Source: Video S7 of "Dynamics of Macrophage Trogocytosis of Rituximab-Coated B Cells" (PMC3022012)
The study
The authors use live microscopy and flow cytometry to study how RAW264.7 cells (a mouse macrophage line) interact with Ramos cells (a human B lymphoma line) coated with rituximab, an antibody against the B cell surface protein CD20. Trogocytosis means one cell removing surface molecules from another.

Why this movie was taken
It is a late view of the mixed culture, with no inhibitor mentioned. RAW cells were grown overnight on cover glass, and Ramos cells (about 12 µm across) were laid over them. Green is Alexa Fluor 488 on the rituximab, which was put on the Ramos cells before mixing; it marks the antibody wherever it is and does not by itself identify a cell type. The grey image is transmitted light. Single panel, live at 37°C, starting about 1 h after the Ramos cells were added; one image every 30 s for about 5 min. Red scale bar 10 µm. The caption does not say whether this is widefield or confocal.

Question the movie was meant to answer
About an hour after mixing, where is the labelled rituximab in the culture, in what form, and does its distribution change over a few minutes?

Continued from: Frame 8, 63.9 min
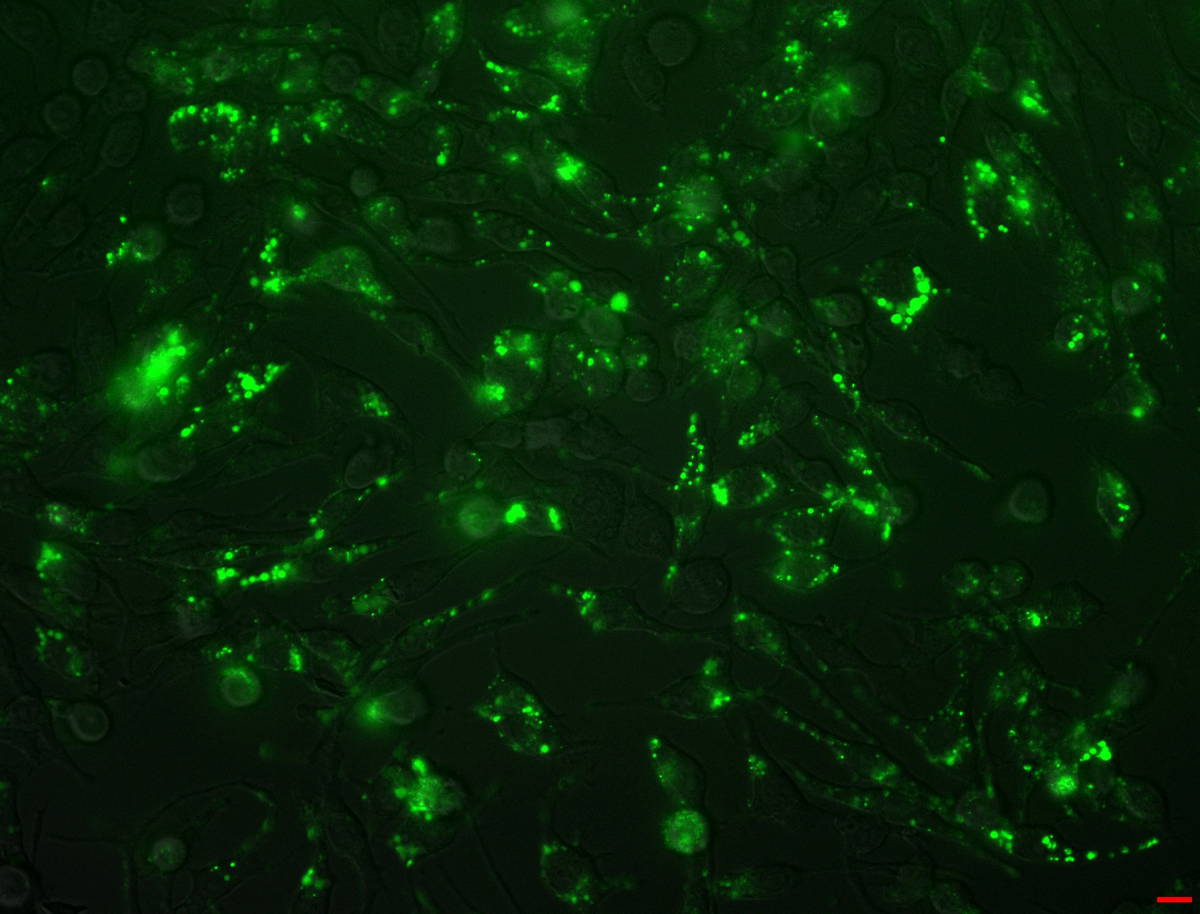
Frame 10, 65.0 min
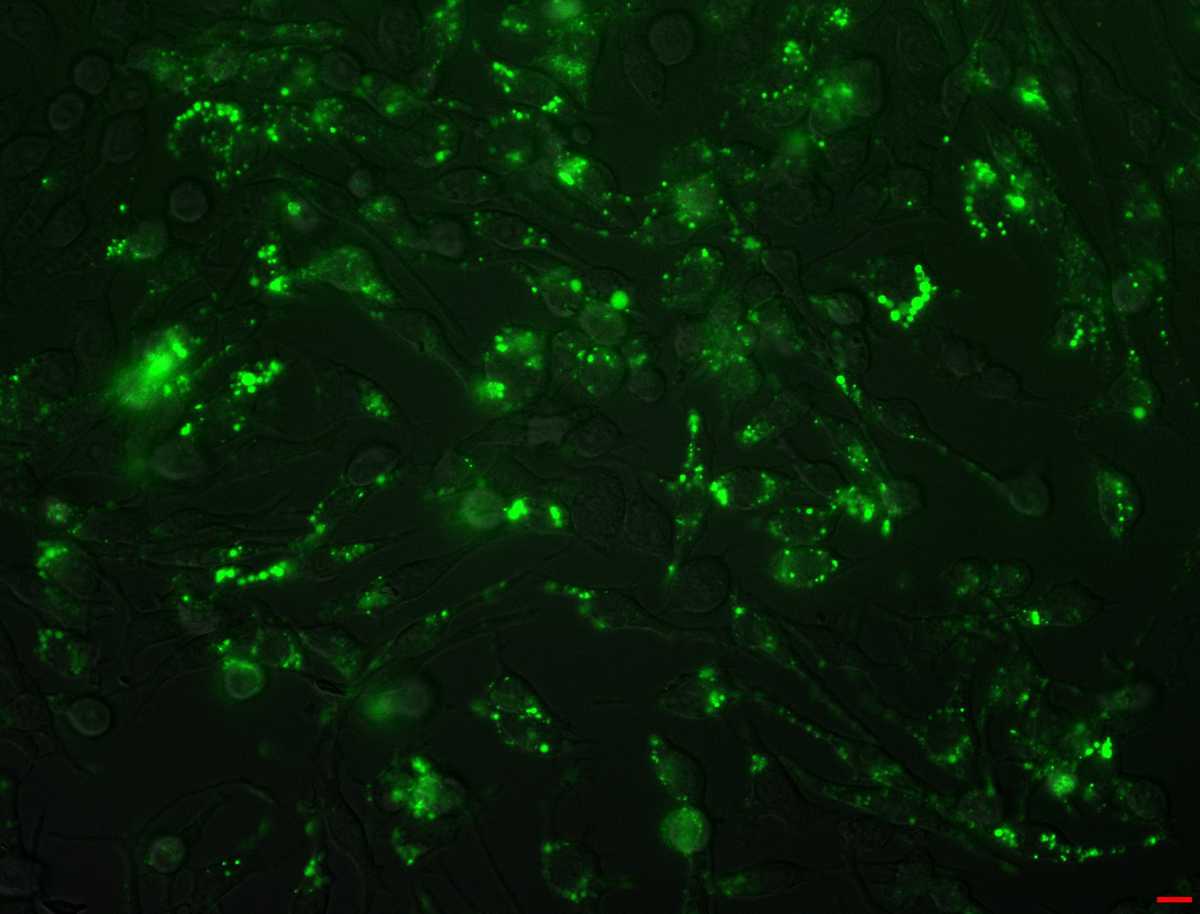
The macrophages end the sequence holding rituximab in a persistent but mobile set of vesicle-like bodies, with no transfer visibly completed. In the crowded group, the large globule nearly stops beside the round, puncta-bearing cell, while its smaller neighbour travels about 5 µm along the same route over this longer step. The cell body they left is now nearly empty of bright label, so this store has been carried into the junction rather than merely jostled. A compact bar of label in the macrophage beside the loose round cell spreads into an arc of separate puncta. In the left-hand macrophage, the 4 µm central body and its row toward the tapered end persist, which fits packing or fusion.

The loose cell, probably a Ramos cell, moves 1–2 µm more and now touches its macrophage, with its brightest rim still along that contact. Antibody held there by Fcγ receptors would look like this, though overlapping macrophage label is possible. The diffusely labelled round cell moves about 2 µm beside its fixed clumps, again suggesting loose attachment. The cell beyond the process tip puts out a projection that appears to meet the tip, without visible antibody passing. Most transfer therefore probably preceded the movie.

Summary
Rituximab binds CD20 on Ramos cells and presents its Fc tail to macrophage Fcγ receptors; in related work, RAW macrophages nibble antibody-coated cells through these receptors, removing antibody with membrane (PMC12716991). By 60.0 min most label is in or on adherent cells, presumably RAW macrophages, as puncta and clumps. Some round cells, probably Ramos, keep diffuse or mottled label, while many are nearly dark. I see no completed transfer through 65.0 min.

The macrophages do move what they hold. In a crowded group, a large globule travels about 13 µm between 61.7 and 63.9 min, out of a cell body and toward a round cell, and a smaller one follows. In a macrophage on the left, puncta gather by 61.7 min into a rounded body about 4 µm wide that persists, by packing or fusion. A loose labelled cell moves about 17 µm between 60.0 and 61.1 min, then creeps 4–6 µm to touch a macrophage by 65.0 min. Its label stays a crescent throughout that approach, and the bright side comes to face the macrophage from 63.9 min. Rolling or antibody held at the contact could explain this.

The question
About an hour after mixing, most labelled rituximab is associated with adherent cells, probably macrophages, as puncta, larger clumps and rows along processes. A minority remains diffuse, mottled or in polar crescents on round cells, probably Ramos. This overall distribution and its total signal are stable for five minutes, while individual packages move by micrometres, occasionally more than a cell diameter. The 60.0 and 65.0 min frames show the stability; 61.1–65.0 min show the rearrangement.

The movie answers the question partly. Location and form are fairly clear, but cell identity rests on shape, haze hides contacts, and vesicles cannot be separated from surface patches. Transfer before 60 min is inferred, and slow or faint transfer during the movie cannot be excluded.

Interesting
First, adherent cells hold very different packages with different mobility: one keeps an almost fixed arc of globules, several times larger than its neighbours' fine puncta, while another sends a large globule 6 µm in 30 s. The globules could be phagocytosed fragments, swollen endosomes or vesicle clusters. The contrast is clear, its cause uncertain. Confocal imaging with LAMP1, a membrane dye and surface quenching of the Alexa label would test it.

Second, puncta sit far out along thin processes and rearrange by several micrometres between frames. Antibody may be captured there and carried in both directions. I am confident of the position and the movement, not of net direction, because beads cannot be followed at 30 s spacing. Faster imaging with and without nocodazole would test microtubule dependence.

Third, a nearly unlabelled cell beyond the tip of one thin process carries a compact rituximab patch at its far pole from 61.1 to 62.8 min, elongates toward the tip, then loses the visible patch by 63.3 min. At 65.0 min a projection appears to meet the tip. This fits a motile Ramos cell with antibody gathered in its uropod, like the capped, crawling Ramos cells in another movie of this study. Whether the patch was shed, removed or turned out of view is unknown; prelabelled Ramos membrane and CD20, plus Fcγ receptor blockade, would help.

